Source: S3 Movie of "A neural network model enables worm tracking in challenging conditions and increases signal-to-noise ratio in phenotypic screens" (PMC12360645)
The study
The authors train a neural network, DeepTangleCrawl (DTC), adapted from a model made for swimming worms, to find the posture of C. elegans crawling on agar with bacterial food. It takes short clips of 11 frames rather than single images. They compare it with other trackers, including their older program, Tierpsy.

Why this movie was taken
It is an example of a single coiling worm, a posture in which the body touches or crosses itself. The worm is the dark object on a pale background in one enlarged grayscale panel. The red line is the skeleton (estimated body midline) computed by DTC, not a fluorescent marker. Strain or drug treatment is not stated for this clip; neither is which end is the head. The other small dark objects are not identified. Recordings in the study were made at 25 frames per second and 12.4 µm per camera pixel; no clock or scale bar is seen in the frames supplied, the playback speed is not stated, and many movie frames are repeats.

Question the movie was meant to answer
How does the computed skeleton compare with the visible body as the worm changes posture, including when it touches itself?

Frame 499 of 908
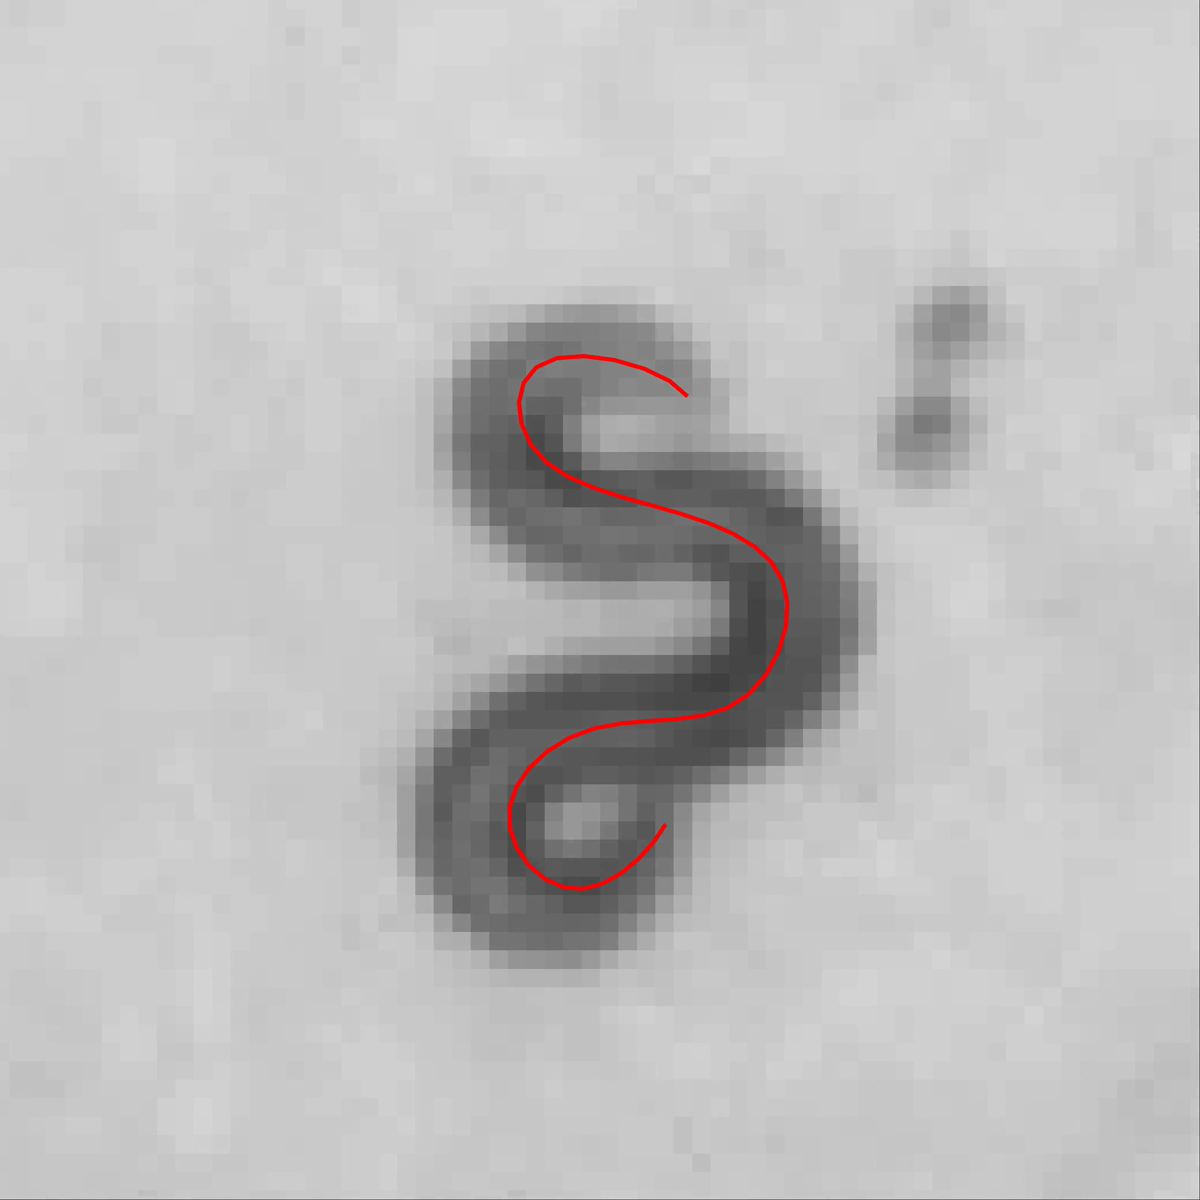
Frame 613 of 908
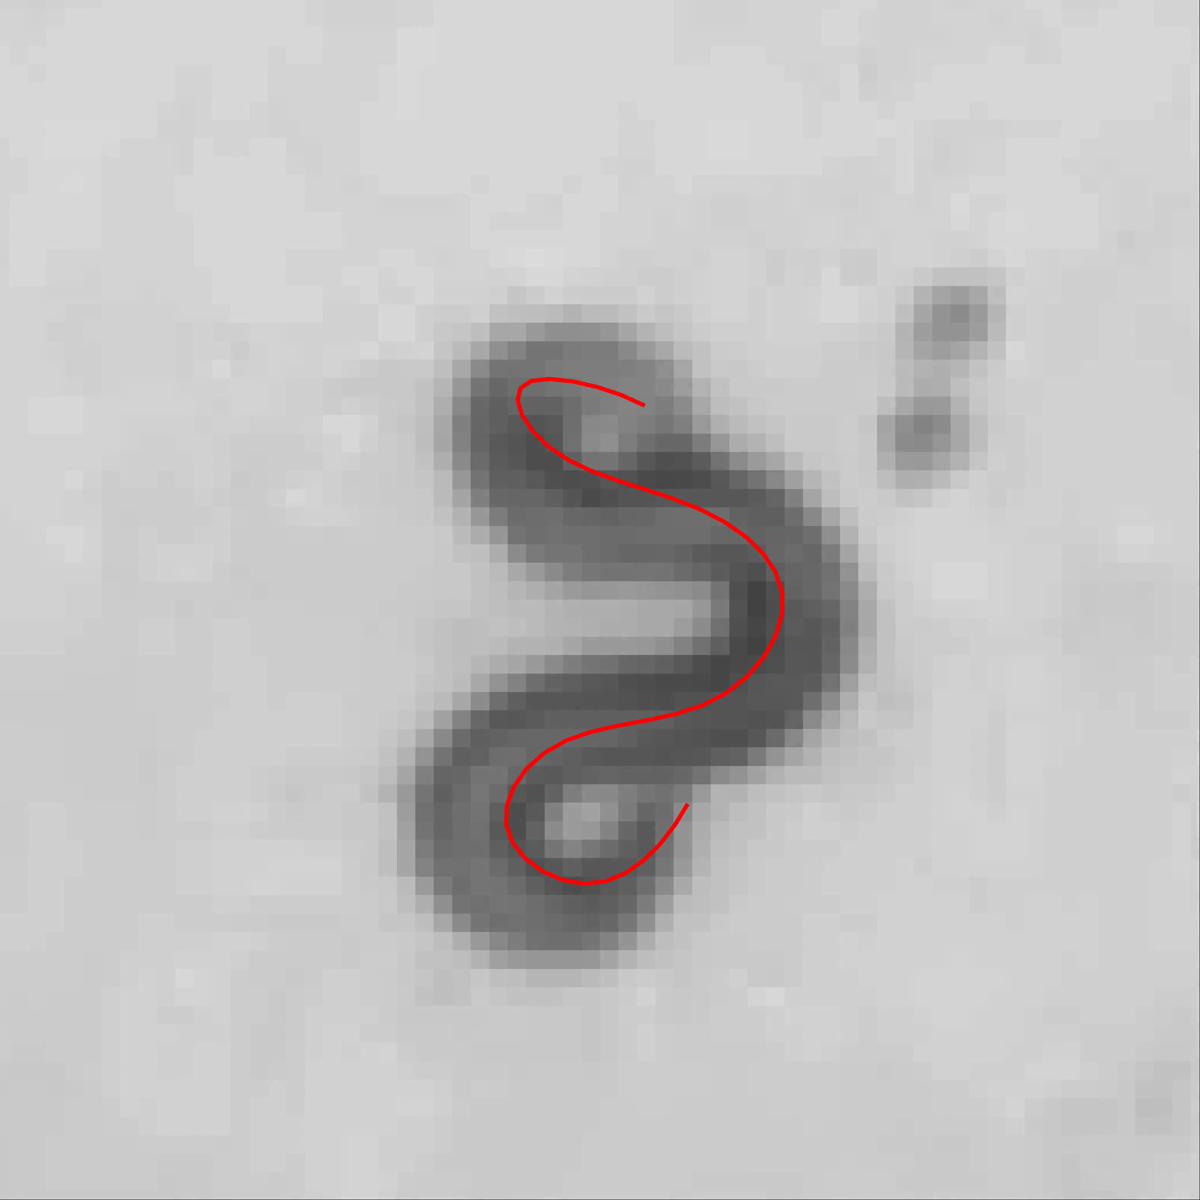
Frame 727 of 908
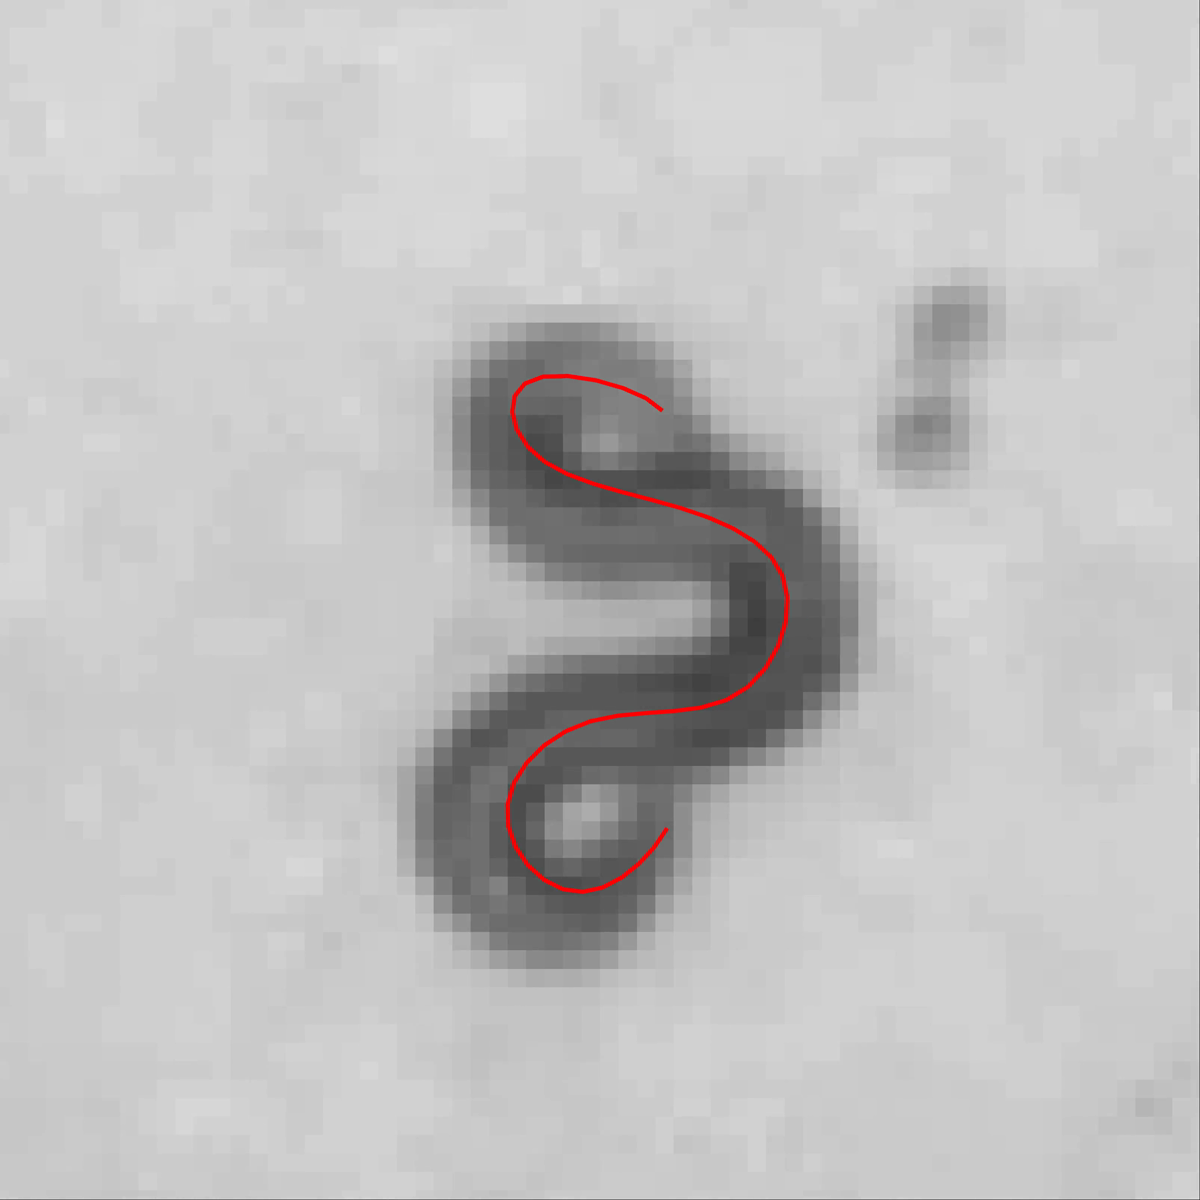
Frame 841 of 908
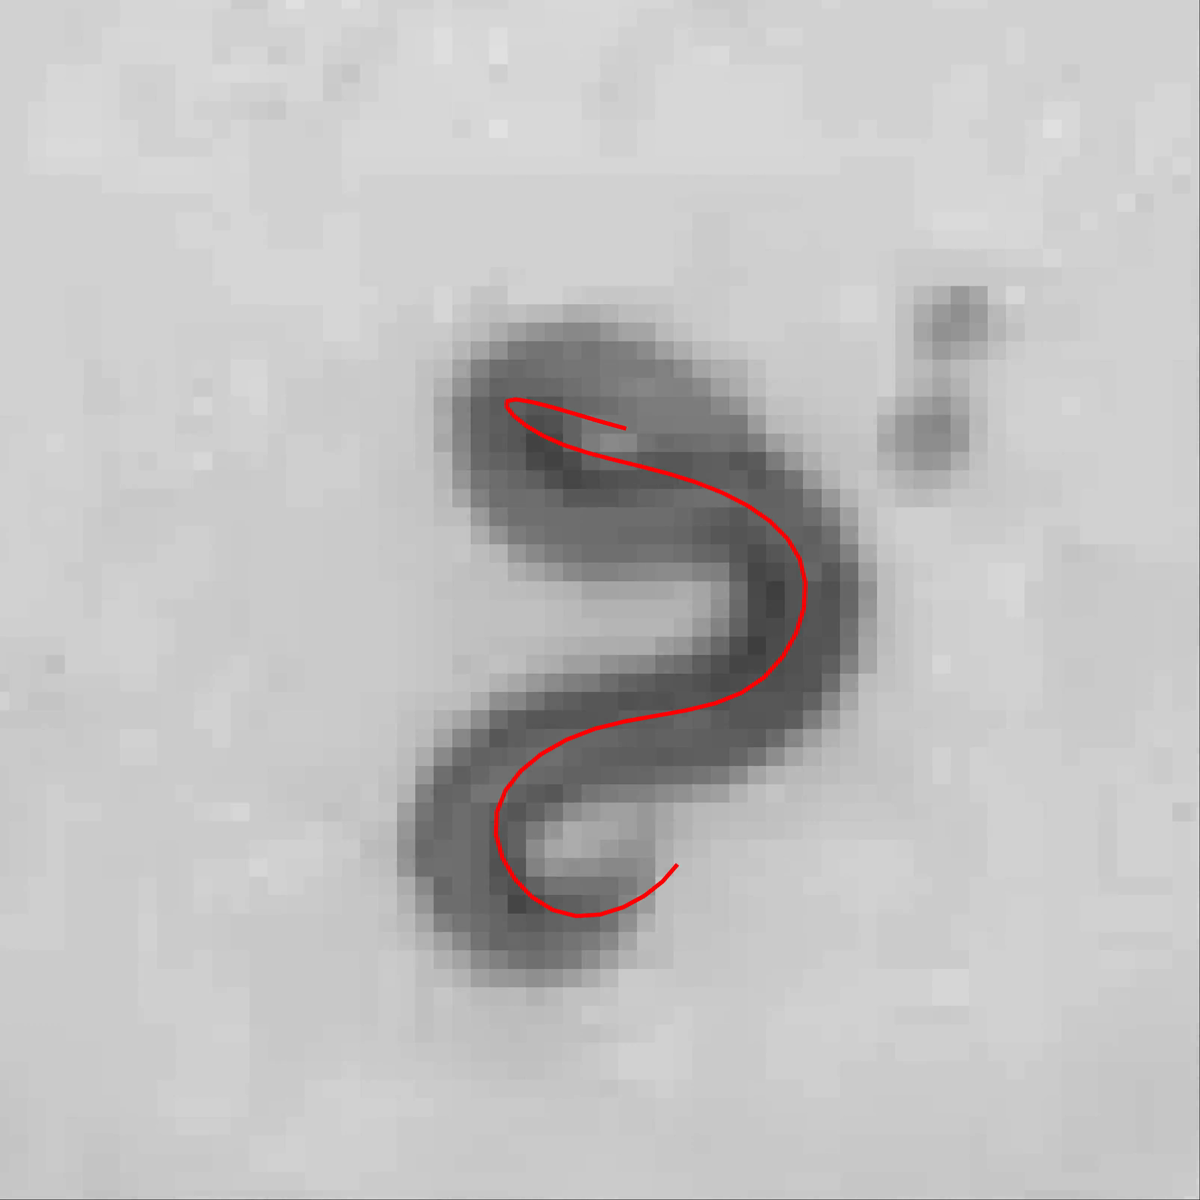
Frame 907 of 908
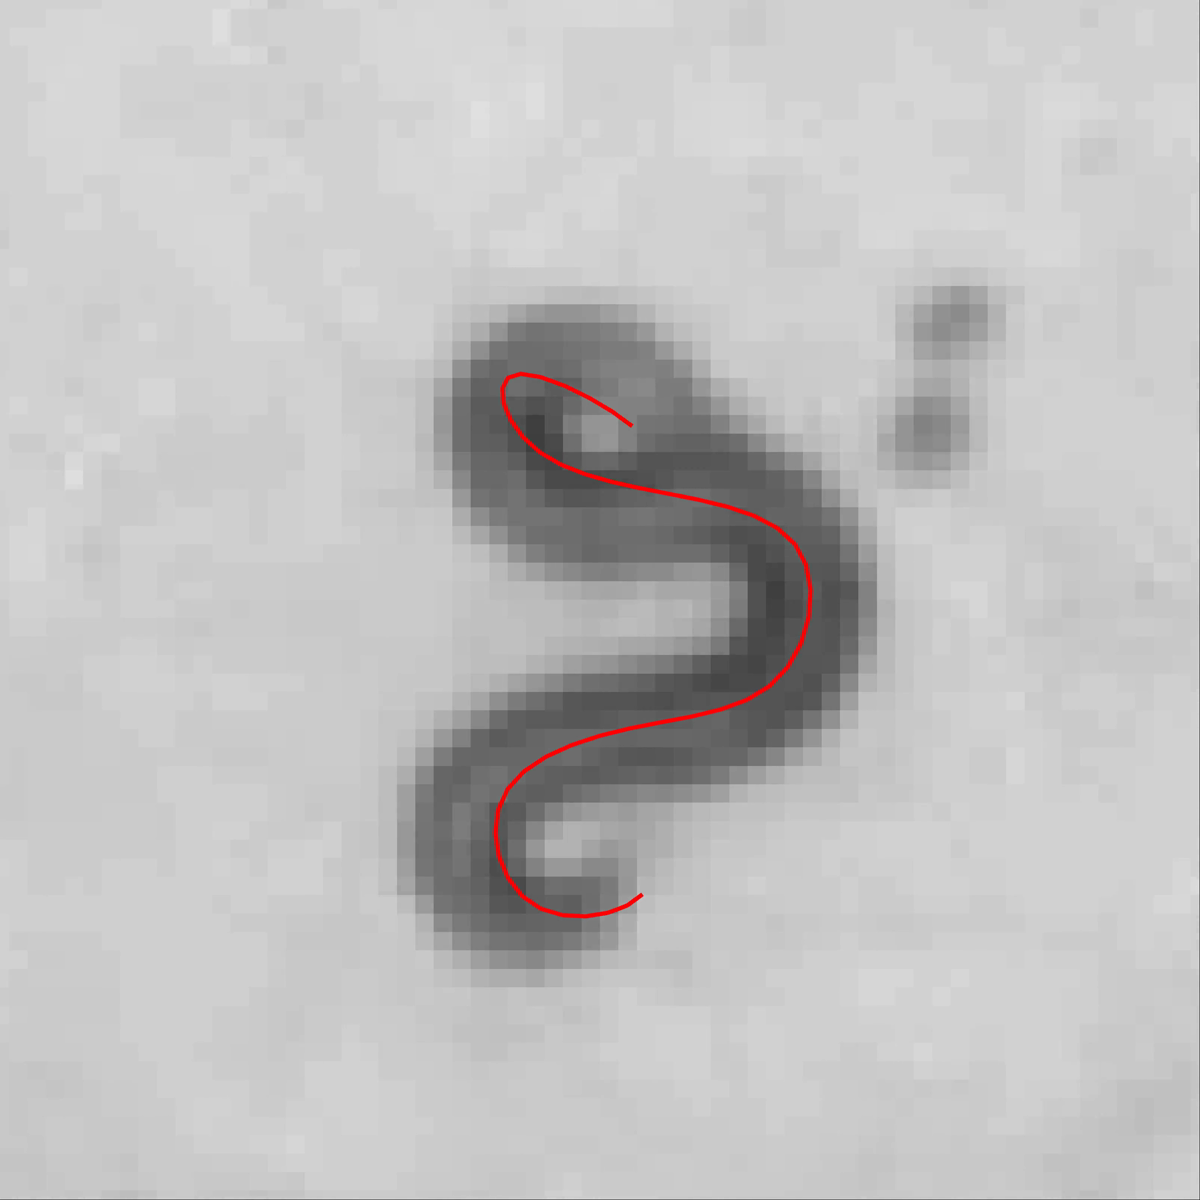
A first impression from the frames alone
The skeleton switches between two preferred solutions whose two ends change together. At 544 and 622-727 the skeleton has a rounder hook and a short end at the larger loop. At 570-613 and 751-803 it has a pinched hook and reaches farther at the loop. The end changes are coupled, like a midline sliding by a small fixed amount. Both pinched episodes coincide with the paler tip meeting or lying along the shoulder. Inference: the network may have two competing solutions for nearly the same image, or may be reacting to a subtle real tip movement and exaggerating it. The second reading tempers the notes' conclusion that the change is pure tracking instability. Downstream, it could mimic small back-and-forth crawling.

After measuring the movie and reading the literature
Worm tracker flips while the worm stays still
In one nearly motionless coiled worm, the computed midline switched seven times between two positions about three or four camera pixels apart at midbody, and at the six switches tested the imaged body showed almost none of the change such a move would cause, so the jumps most likely belong to the software rather than to the worm.

A worm that is holding a coil should yield a steady midline. Here it does not. The decisive tests of cause (candidate scores, noise-perturbed reruns) could not be run from the movie, so the cause stays open.

Between about frames 565 and 800 the body lies almost still in an S with its paler tip tucked against the shoulder, while the DTC skeleton alternates between a rounded hook with a short lower end and a pinched hook with a longer reach at the lower loop. One shape component holds 92% of the variance over 499-841 and falls into two groups. There are seven switches in this one worm, including two brief round trips that the first reader missed, at 683-691 and 783-787. At the six measured, the midbody point moves 2.6-4.1 camera pixels (32-51 µm), the lower end 2.4-4.2 and the upper end 0.9-2.0: a slide combined with a pinch, not a rigid slide. After 815 the change is gradual, as the lower loop opens.

Does the worm move? I warped each pre-switch image by the skeleton's displacement and asked how much of the predicted change appeared. At none of six switches did it: slopes were at most 0.036, against 0.26 and 0.40 for two windows of slow change. Because those controls recover only part of a real motion, perhaps a seventh of the move could be real. The body centroid differs by under 0.1 pixel between states, the skeleton's by about one pixel vertically.

Some evidence favours a real trigger. Tip change exceeds background at two of seven switches, 568 and 736, and the image predicts the state moderately (AUC 0.73), though not the brief flips. So tip contact may tip the balance, but it does not account for the five other switches.

The best explanation is a tracker near a decision boundary in a coil that offers little motion information. The parent network keeps the most confident of many specialised predictors, so a change of winner is plausible but inferred. One continuous, very steep predictor remains a serious rival.

The paper partly contains this. Fig 3C plots curvature for this worm with the same sequence of double tooth, spike and step, without comment. The authors do state that DTC can be off-centre or shifted along the body, and that still coils are difficult. Competing solutions for coiled worms were described, and resolved by temporal filtering, earlier. Of 14 near-stationary isolated worms in S1 Movie, none was found flipping, but only seven were inspected and none was a comparable coil.

The lesson is modest: curvature or speed from recovered coils may contain software jumps. This is one tracking artefact, already visible in the paper's figure, and not a behaviour.

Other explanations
1. Real back-and-forth crawling by the amount the skeleton moves: about 2%. For: the ends move together at the switches and traced length is nearly constant. Against: 0 of 6 switches show the predicted image change, the body centroid is fixed, and the lower-loop end shows no excess change at any of 7 switches.
2. Real subtle tip movement exaggerated by one continuous predictor: about 33%. For: excess tip change at 568 and 736; moderate image prediction of the state; the pinched shape becomes usual as the tip lies along the shoulder; partial relaxation at 583-590; frames in transition. Against: 5 of 7 switches have no excess image change, including two brief round trips. Spline smoothing may create the intermediate shapes. The first reader's second option is therefore not refuted.
3. Splice, repeated frame or overlay misregistration: about 3%. Against: body and background continue across switches, and the line changes shape as well as position. The skeleton does lie off-centre in both states, which is a separate standing error.
4. Spline interpolation alone: about 2%. The paper used every third frame plus a smoothing spline for Fig 3; that could broaden a jump but should not by itself produce two plateaus. Whether this movie used it is not stated.

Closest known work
Nearest: PMC12360645 (source, opened): same worm and same flips in the Fig 3C trace; its text reports static along-body shift and off-centre error. Left as new: only the reading of those teeth as repeated switching without matching body motion, measured in one worm.
PMC10356847 (DeepTangle, passages opened): specialised independent predictors, confidence scores and non-max suppression, a possible mechanism; no report of flipping in the passages read.
PMC5030097 (opened, passages): coiled images yield several posture solutions per frame, so multiple minima are kept and resolved over the sequence. Same kind of ambiguity; differs in being image-matching minima, not a neural tracker's output.
PMC8078761 (WormPose, opened, passages): ambiguity of coiled shapes and head-tail double solutions; ours is not a head-tail flip.
PMC13399524 (PumpKin, opening of abstract only, not opened): keypoint trackers can drift and become unstable.

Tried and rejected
A global overlay offset or scale fit: both states fit best with some shrinkage and only slightly darker pixels, so it was uninformative. High end-end correlation as proof of sliding: rejected, because it is not consistent inside states. Counting S1 Movie steps of 3-5 display px as repeats: rejected, because they did not alternate between levels and most (5 of 7 inspected) came with clear image change. BIC alone as evidence of flipping: rejected, because it also preferred two components in most S1 worms, which drifted between positions. Frames 815-907 as a further flip: rejected, because the change is gradual and the lower loop really opens.

